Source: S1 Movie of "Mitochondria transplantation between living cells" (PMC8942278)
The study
The authors use FluidFM, an atomic force microscope whose cantilever contains a microfluidic channel, to enter single living cells in culture and to take out or inject cell contents by controlling force and pressure under the microscope.

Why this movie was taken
It illustrates the extraction procedure. The caption calls the cells HEK cells; the methods list only HEKa (primary human keratinocytes), U2OS, COS7 and HeLa, so the exact cell type is uncertain. Single brightfield view, no fluorescent marker. The large object entering from the top is the cantilever, whose channel was prefilled with perfluorooctane, a liquid that does not mix with water and has a different refractive index from cell extract, so a border between the two liquids can be seen. In the general protocol the tip is driven into the cell and negative pressure is applied; the pressure and its timing are not given for this movie. The printed clock runs from 0 to 150 s, 76 frames, about 2 s apart. Scale bar 10 µm.

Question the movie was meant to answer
What can be seen in the cell and inside the cantilever channel during an extraction attempt, and when?

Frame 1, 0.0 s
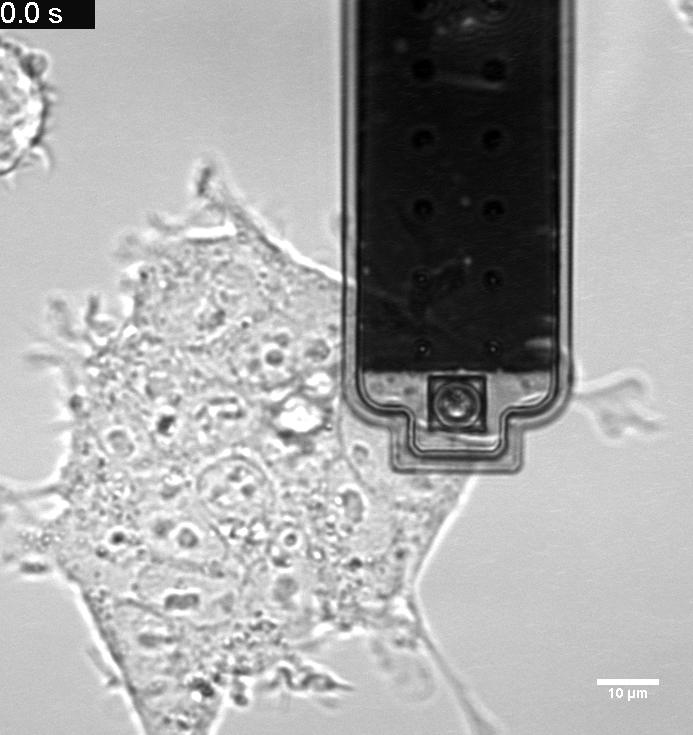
The targets are adherent cells packed into a small island, probably epithelial. Each cell is a pressurised, water-rich compartment: a thin plasma membrane over an actin cortex encloses a crowded cytoplasm of organelles and cytoskeleton around a nucleus. The experiment asks whether a hollow tip can breach that membrane and draw out fluid and organelles, and how the cell responds. Normally, membrane can seal around a narrow probe and calcium-triggered repair can close small wounds, but removing too much volume should make a cell sink or collapse.

At 0 s the island looks intact and well spread. Its straight or concave free edges suggest a cortex under tension, and thin processes, probably retraction fibres or protrusions, anchor it to the substrate. Several nuclei show as smooth ovals with dense nucleoli, about 12 µm across in the clearest one, amid granular cytoplasm rich in vesicles and other organelles. Without a label, mitochondria cannot be identified with confidence.

The pyramidal tip lies over the cell at one free margin of the island. The smooth area with dense, nucleolus-like bodies beside it may be that cell's nucleus. No swelling, blebbing or collapse is visible. No extract surrounds the pyramid, but a short bright border already lies in the channel's front end, probably a small pocket of another fluid left from filling, so it cannot be counted as something taken from this cell. A single focal plane cannot show whether the tip is touching, indenting or already inside the cell.

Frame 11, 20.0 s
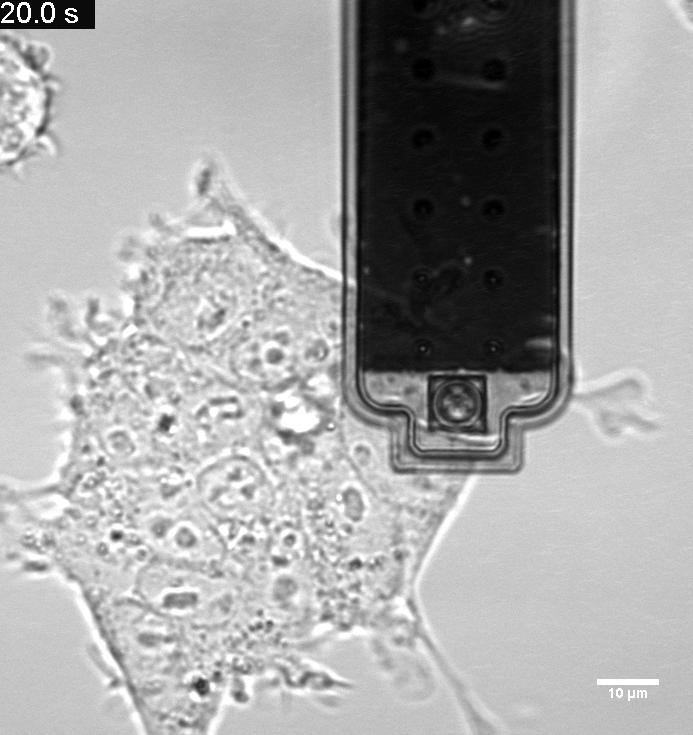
The target cell has probably begun to give up fluid near the end of this interval. The inside of the hollow pyramid keeps one appearance until about 14 s, then changes abruptly at 16-20 s, which fits watery cytoplasm entering through the aperture and pushing back the oil, since the two liquids bend light differently. Medium drawn in around an imperfect seal would look the same. Nothing has yet left the pyramid for the channel, where the short border already present at 0 s has not moved.

The cell hardly reacts. Just before, at 14 s, dense bodies and a line, probably a cell border, near the cantilever shift together by only about 0.1 µm and the cantilever's outline changes focus slightly, so a change of force or suction at that moment is possible. The free edge keeps its taut curve and no bleb or sunken region appears. A separate rounded cell away from the island smears in the same frame and is sharp again at 16 s, so it is loosely held and something, perhaps a brief jolt or fluid movement, disturbed it while the spread island stayed put.

Inside the cytoplasm across the island, small granules change position while nuclei and outlines stay put, probably a mix of motor-driven transport and random jostling by the active cytoskeleton. Because granules also shift in cells far from the tip, this motion is no evidence of aspiration.

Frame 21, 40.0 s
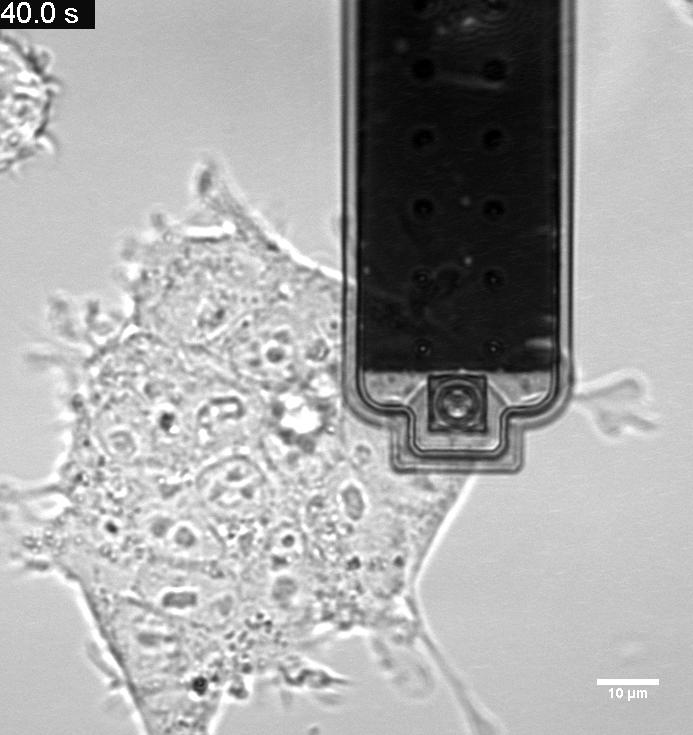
The target cell is probably losing fluid steadily now. A ring-like front spreads outward inside the hollow pyramid from about 20 s, reaches its edges by about 30 s, and emerges into the channel at 32 s as a curved border on one side. By 34 s the border flanks both sides, and the short bright border in the channel's front end, fixed since 0 s, has vanished, probably swept into the new pocket. This unbroken path from the pyramid outward supports watery fluid entering at the aperture and displacing perfluorooctane, with which it does not mix. Medium leaking in around an imperfect seal would follow the same path.

By 40 s the pocket around the pyramid covers roughly 170 µm². Related probes have a channel 0.8 µm high and a pyramid holding about 90 fL (PMC9402441); with those values the probe would hold about 0.2 pL. Part of that may be the pocket already there at the start.

The cell shows no sign of collapse: its free edge stays taut and its dense nucleolus-like bodies keep their places to within about half a micrometre. The cortex and adhesions probably hold its outline. I cannot identify organelles in the extract. Granules keep jostling across the island, including far from the tip.

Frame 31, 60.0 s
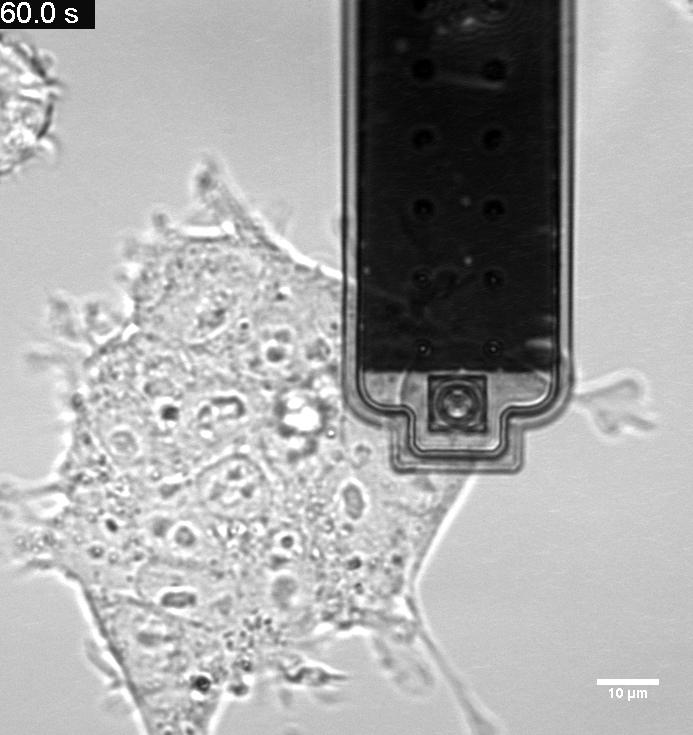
The target cell is probably still losing fluid to the probe, without yet losing its shape. The pocket spreads lopsidedly: on one side the border travels about 10 µm and reaches the channel's outer corner by 60 s, while on the other it advances about 4 µm and then halts from the mid-40s. A third stretch of border runs back into the darker part of the channel, faint but traceable, and by about 58 s comes to rest between the first pair of internal pillars. The uneven advance probably reflects how the liquids wet the channel and catch on its walls and pillars, not a direction of flow within the cell.

The pocket grows from roughly 170 to 300 µm² in these 20 s. With a channel 0.8 µm high, as in related probes (PMC9402441), that adds about 0.1 pL, or some 5 fL per second, which could be a noticeable fraction of a cell's volume if it all came from the cytoplasm.

Yet the free edge stays taut and the dense nucleolus-like bodies keep their places, with no bleb or sinking. Granules rearrange locally across the island without streaming toward the tip. Leakage of medium remains possible, and no organelle can be recognised in the pocket.

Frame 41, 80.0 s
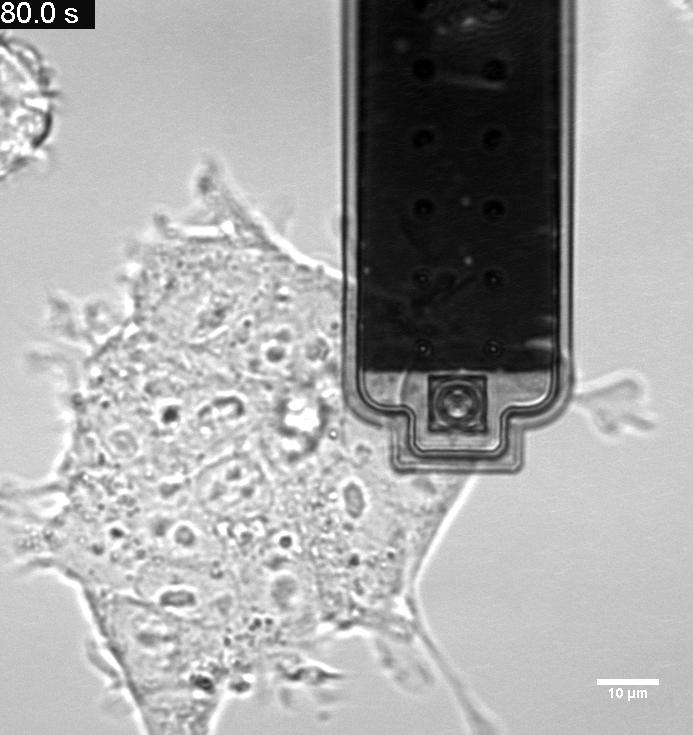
The target cell is probably still giving up fluid, but the flow has slowed sharply. The leading border meets the channel's side wall by about 62 s and swings into the darker part of the cantilever, where it remains faintly visible and flattens in line with the first pair of internal pillars by about 66 s. After that it creeps by less than a micrometre up to 80 s, and the opposite border barely moves. The pocket grows only from about 300 to 330 µm² over the whole interval.

The stall begins as the front reaches the pillars, so the curved oil-water border may be caught there and resist further entry; the cell need not have run out of fluid. Organelles or cytoskeleton partly blocking the aperture, or weak suction, could also slow a crowded, elastic cytoplasm.

The cell tolerates whatever has been lost: its free edge stays taut, the dense nucleolus-like bodies hold their places, and no bleb or collapse appears. The refractile vesicle cluster beside the cantilever changes shape and looks smaller, but granules also rearrange far from the tip, so ordinary organelle movement or a slight focus change explains this better than aspiration.

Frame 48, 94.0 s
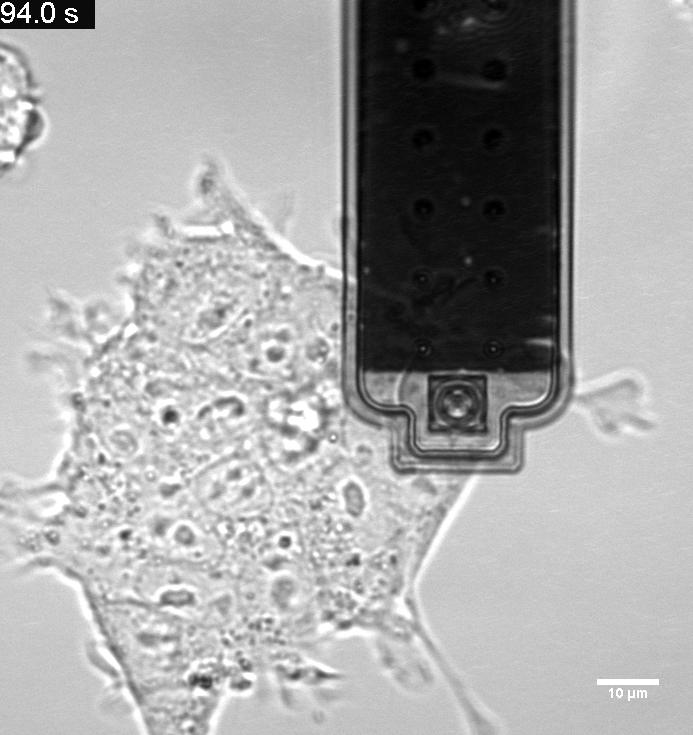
The target cell is probably still yielding only a trickle of fluid. The front held near the internal pillars stays almost still until 92 s, then on the fast side steps about 1 µm deeper into the dark part of the channel between 92 and 94 s; the slower border edges outward by only a fraction of a micrometre. The cell keeps its taut free edge and its dense nucleolus-like bodies stay in place, so the loss remains within what its cortex and adhesions can bear. The refractile vesicle cluster beside the cantilever, which looked smaller at 80 s, has spread again, further evidence against its having been aspirated.

The separate, rounded cell away from the island is disturbed again. It smears at 92 s, as it did at 14 s, and by 94 s is back in focus with a changed outline, set further back and with a dark bulge on its margin. That suggests a weakly anchored cell lifting, rolling or resettling. The spread island does not move with it, so a stage jump is unlikely.

The front in the channel steps within the same two seconds, and the cantilever's outline changes focus slightly. A shared jolt or a change in pressure or flow could have freed the caught border and moved the loose cell, though two coincidences are not proof.

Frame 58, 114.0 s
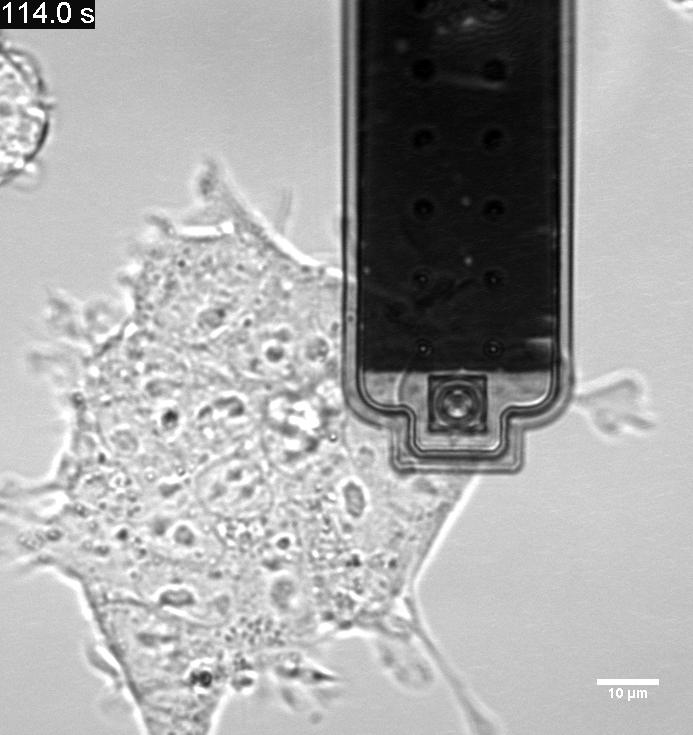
The flow from the target cell has probably almost stopped. The slower border of the pocket has moved by less than half a micrometre since 94 s, and the front in the darker part of the channel, faint but traceable, stays in line with the first pair of internal pillars. Since both visible fronts are still, hidden filling is unlikely. The border may be held by the pillars until pressure overcomes that hold; a clogged aperture, or suction balanced by the gel-like resistance of the cytoplasm, would look alike. The cell's free edge stays taut and its dense nucleolus-like bodies hold their places, so there is still no sign of collapse or delayed blebbing about 80 s after the border entered the channel.

The detached, rounded cell keeps remodelling. The dark bulge on its margin at 94 s flattens to a crescent by 98 s, then to a thin rim as the outline becomes smoothly rounded, with small protrusions remaining. A retracting bleb, in which actin cortex re-forms under the membrane and pulls it back, could do this; the cell simply settling after its jump is as likely. Granules in the island regroup locally, without streaming toward the tip.

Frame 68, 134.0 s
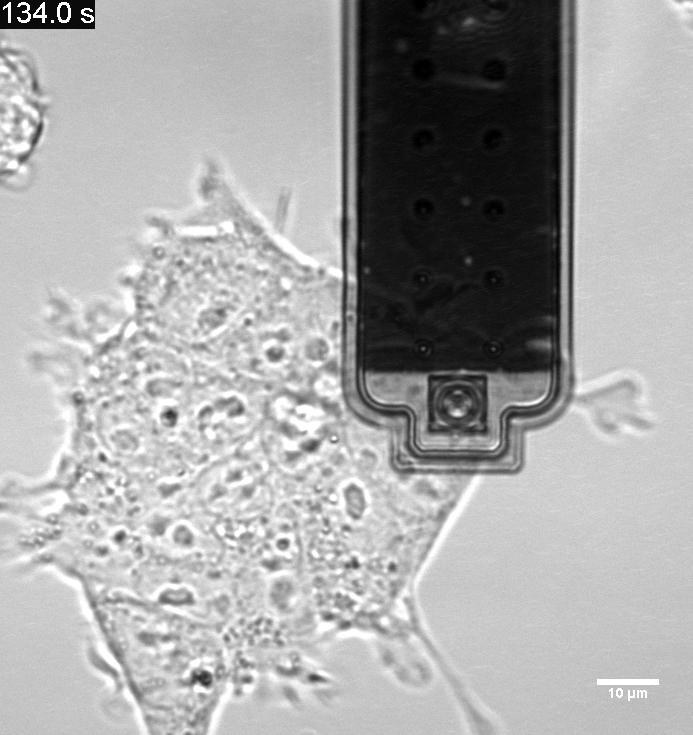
The target cell has probably resumed giving up fluid at a faster rate. At 116 s the front held near the channel's internal pillars starts to move: on the fast side it advances deeper into the dark part, between the pillars it bulges forward from about 118 s, and the slower border, nearly still for about a minute, moves about 3 µm outward between 116 and 128 s. By 130 s that border has left the clear zone and entered the dark part, where it keeps advancing to 134 s. All segments move away from the aperture, so this is inflow displacing oil, not a release of pressure letting the oil return. The release may mean the oil-water border broke free of the pillars, that suction was raised, or that a blockage at the aperture cleared.

The cell shows no matching distress: its free edge stays taut and its dense nucleolus-like bodies hold their places to within about half a micrometre, without blebs or collapse. No organelle is recognisable in the extract, and leaked medium remains possible.

Far from the tip, a ring-like vesicle roughly 1.5 µm across appears near another free edge of the island by 120 s and persists. It could be a macropinosome or a vesicle moving into focus, and is probably unrelated to extraction.

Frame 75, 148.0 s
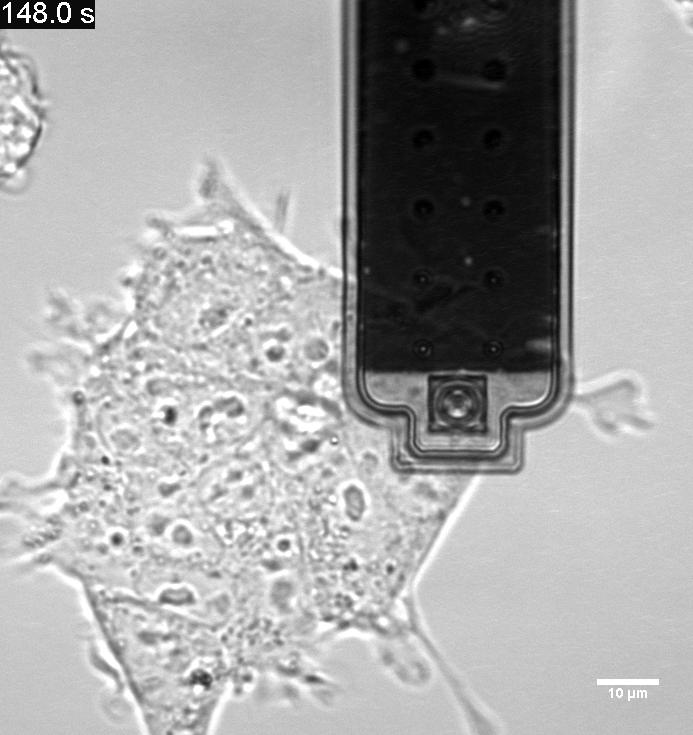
The target cell ends this stretch looking intact while fluid probably still flows out of it. In the darker part of the channel the curved fronts keep moving away from the aperture: the one on the side that filled last advances by about 4 µm, and the one on the opposite side by about 2 µm, up to 148 s. None withdraws. The watery area now covers roughly 490 µm²; with the dimensions of related probes (0.8 µm channel, 90 fL pyramid; PMC9402441) that is close to 0.5 pL. In other cell types, extracts of 0.2-3.5 pL left most cells alive (PMC9402441), so survival of such a loss would not be surprising. Some of the fluid may be leaked medium or the pocket present at the start.

The cell's free edge stays taut, its dense nucleolus-like bodies shift by less than a micrometre, and no bleb or sinking appears almost two minutes after the border entered the channel. Its cortex and adhesions have probably borne the loss, although height cannot be read from a single focal plane. The tip stays in place, so whether the membrane would reseal after withdrawal remains untested.

Ordinary organelle traffic continues: near the island's far margin a compact dark granule, perhaps a lysosome or lipid droplet, stays distinct. Granules elsewhere regroup locally, without streaming toward the tip.

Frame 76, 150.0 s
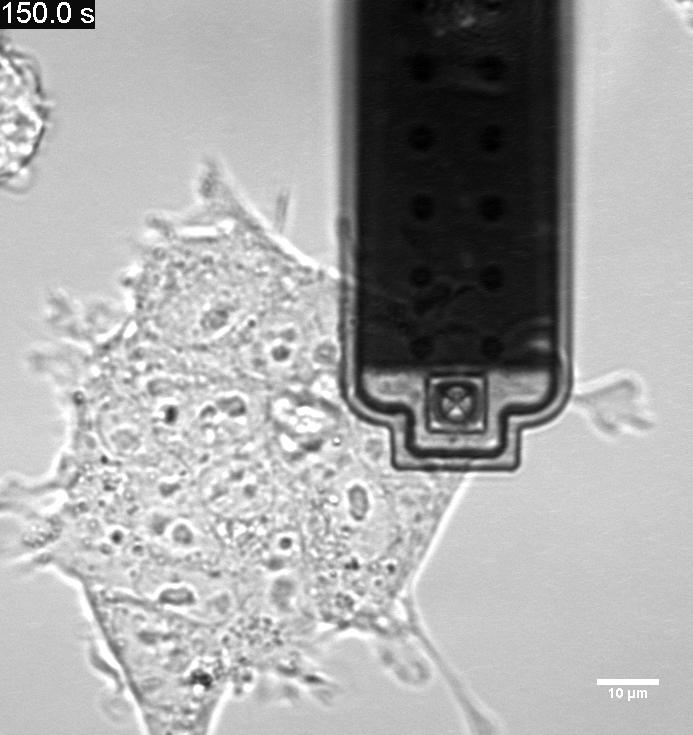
The probe has probably been lifted, and the target cell recoils as the load comes off. Between 148 and 150 s the pyramid and cantilever change focus sharply while most of the island stays sharp. The cell's free edge, steady until now, jumps inward by about 1 µm beside the probe and less farther along. A large dense body near the tip shifts about 0.6 µm toward it, and a fainter one at the cantilever's edge moves about 2 µm; other structures close to the tip change so much that I cannot match them. Structures farther away barely move. Such local convergence fits elastic cytoplasm and cortex springing back after being pressed aside. Membrane clinging to the rising tip, or a sudden fluid loss, could also draw them inward, and the free edge ends about 1 µm inside its line at 0 s.

This makes mechanical contact before the lift much more likely, but does not prove penetration. No oil border reappears in the clear part of the channel and the curved fronts remain in the darker part, so the fluid has probably been retained. The cell shows no bleb or collapse, but the entry site remains hidden, and one frame is too short to judge resealing or survival.

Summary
An adherent cell is a membrane-bound, gel-like compartment whose cortex and adhesions hold its outline. A hollow tip that breaches it can draw fluid out, pushing back the immiscible oil in the probe. The pyramid's interior stayed unchanged until about 14 s, then changed abruptly at 16-20 s, probably as watery fluid entered. The front spread through the pyramid, emerged into the channel at 32 s and surrounded the pyramid by 34 s. It filled quickly and lopsidedly to about 60 s, almost stalled near the channel's first internal pillars until about 114 s, was released at 116 s, left the clear zone at 130 s and kept advancing in the darker part to 148 s. Throughout, the target kept its taut edge and its nucleolus-like bodies within about a micrometre, without blebbing or collapse, while granules rearranged locally across the island. At 150 s the probe abruptly changed focus, probably lifting; the cell's free edge jumped inward by about 1 µm and nearby cytoplasm shifted toward the tip.

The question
The movie answers much of it. In the channel, a fluid front can be followed from the pyramid (16-20 s) to the channel (32 s), one side wall (about 62 s), a pause at the pillars (about 60-116 s) and the darker part (to 148 s); it is retained at 150 s. A short border in the channel's front end was present from 0 s, did not move until it was overrun at 34 s, and was not extract from this attempt. The cell shows no visible volume loss up to 148 s, then a local recoil, which supports earlier mechanical contact. The movie does not prove penetration, exclude leaked medium, identify organelles in the fluid, or show whether the membrane resealed.

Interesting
1. The target cell kept its shape despite possibly substantial loss. With the 0.8 µm channel and 90 fL pyramid of related probes (PMC9402441), the fluid reaches roughly 0.2 pL at 40 s, 0.33 pL at 60 s and 0.5 pL at 148 s. In that work the average extract was about 1.1 pL, most cells survived, and macrophages regained their volume within hours. Cortical support, thinning in height, water re-entry or leaked medium could explain the steady outline (low confidence). Cytosolic dye in the cell, a second dye in the medium and confocal volume measurements would separate them.

2. Flow came in two bursts separated by a pause of nearly a minute. Capillary holding of the oil-water border by the pillars is likely, since the stall began there (moderate confidence); a clogged aperture or changed suction is possible. A recorded pressure trace, and the same suction applied in plain medium, would tell. A loosely held rounded cell smeared at 14 and 92 s, each time within a few seconds of a change in the channel, which hints at a shared jolt or pressure change (low confidence).

3. The target recoiled at 150 s: about 1 µm at the free edge, 0.6 µm for a large dense body and about 2 µm for a fainter one at the cantilever's edge. Elastic recoil or membrane adhesion is likely (moderate confidence); sudden fluid loss is possible. Force curves, membrane and actin labels, and lifts without suction would test this.

4. A thin, straight structure a few micrometres long stands beside one free edge of the island at 134 and 150 s, faint at 94 s and not evident at 0 or 40 s. It could be a filopodium, a retraction fibre or debris (low confidence). Live actin and membrane labelling, with untouched islands as controls, would decide.

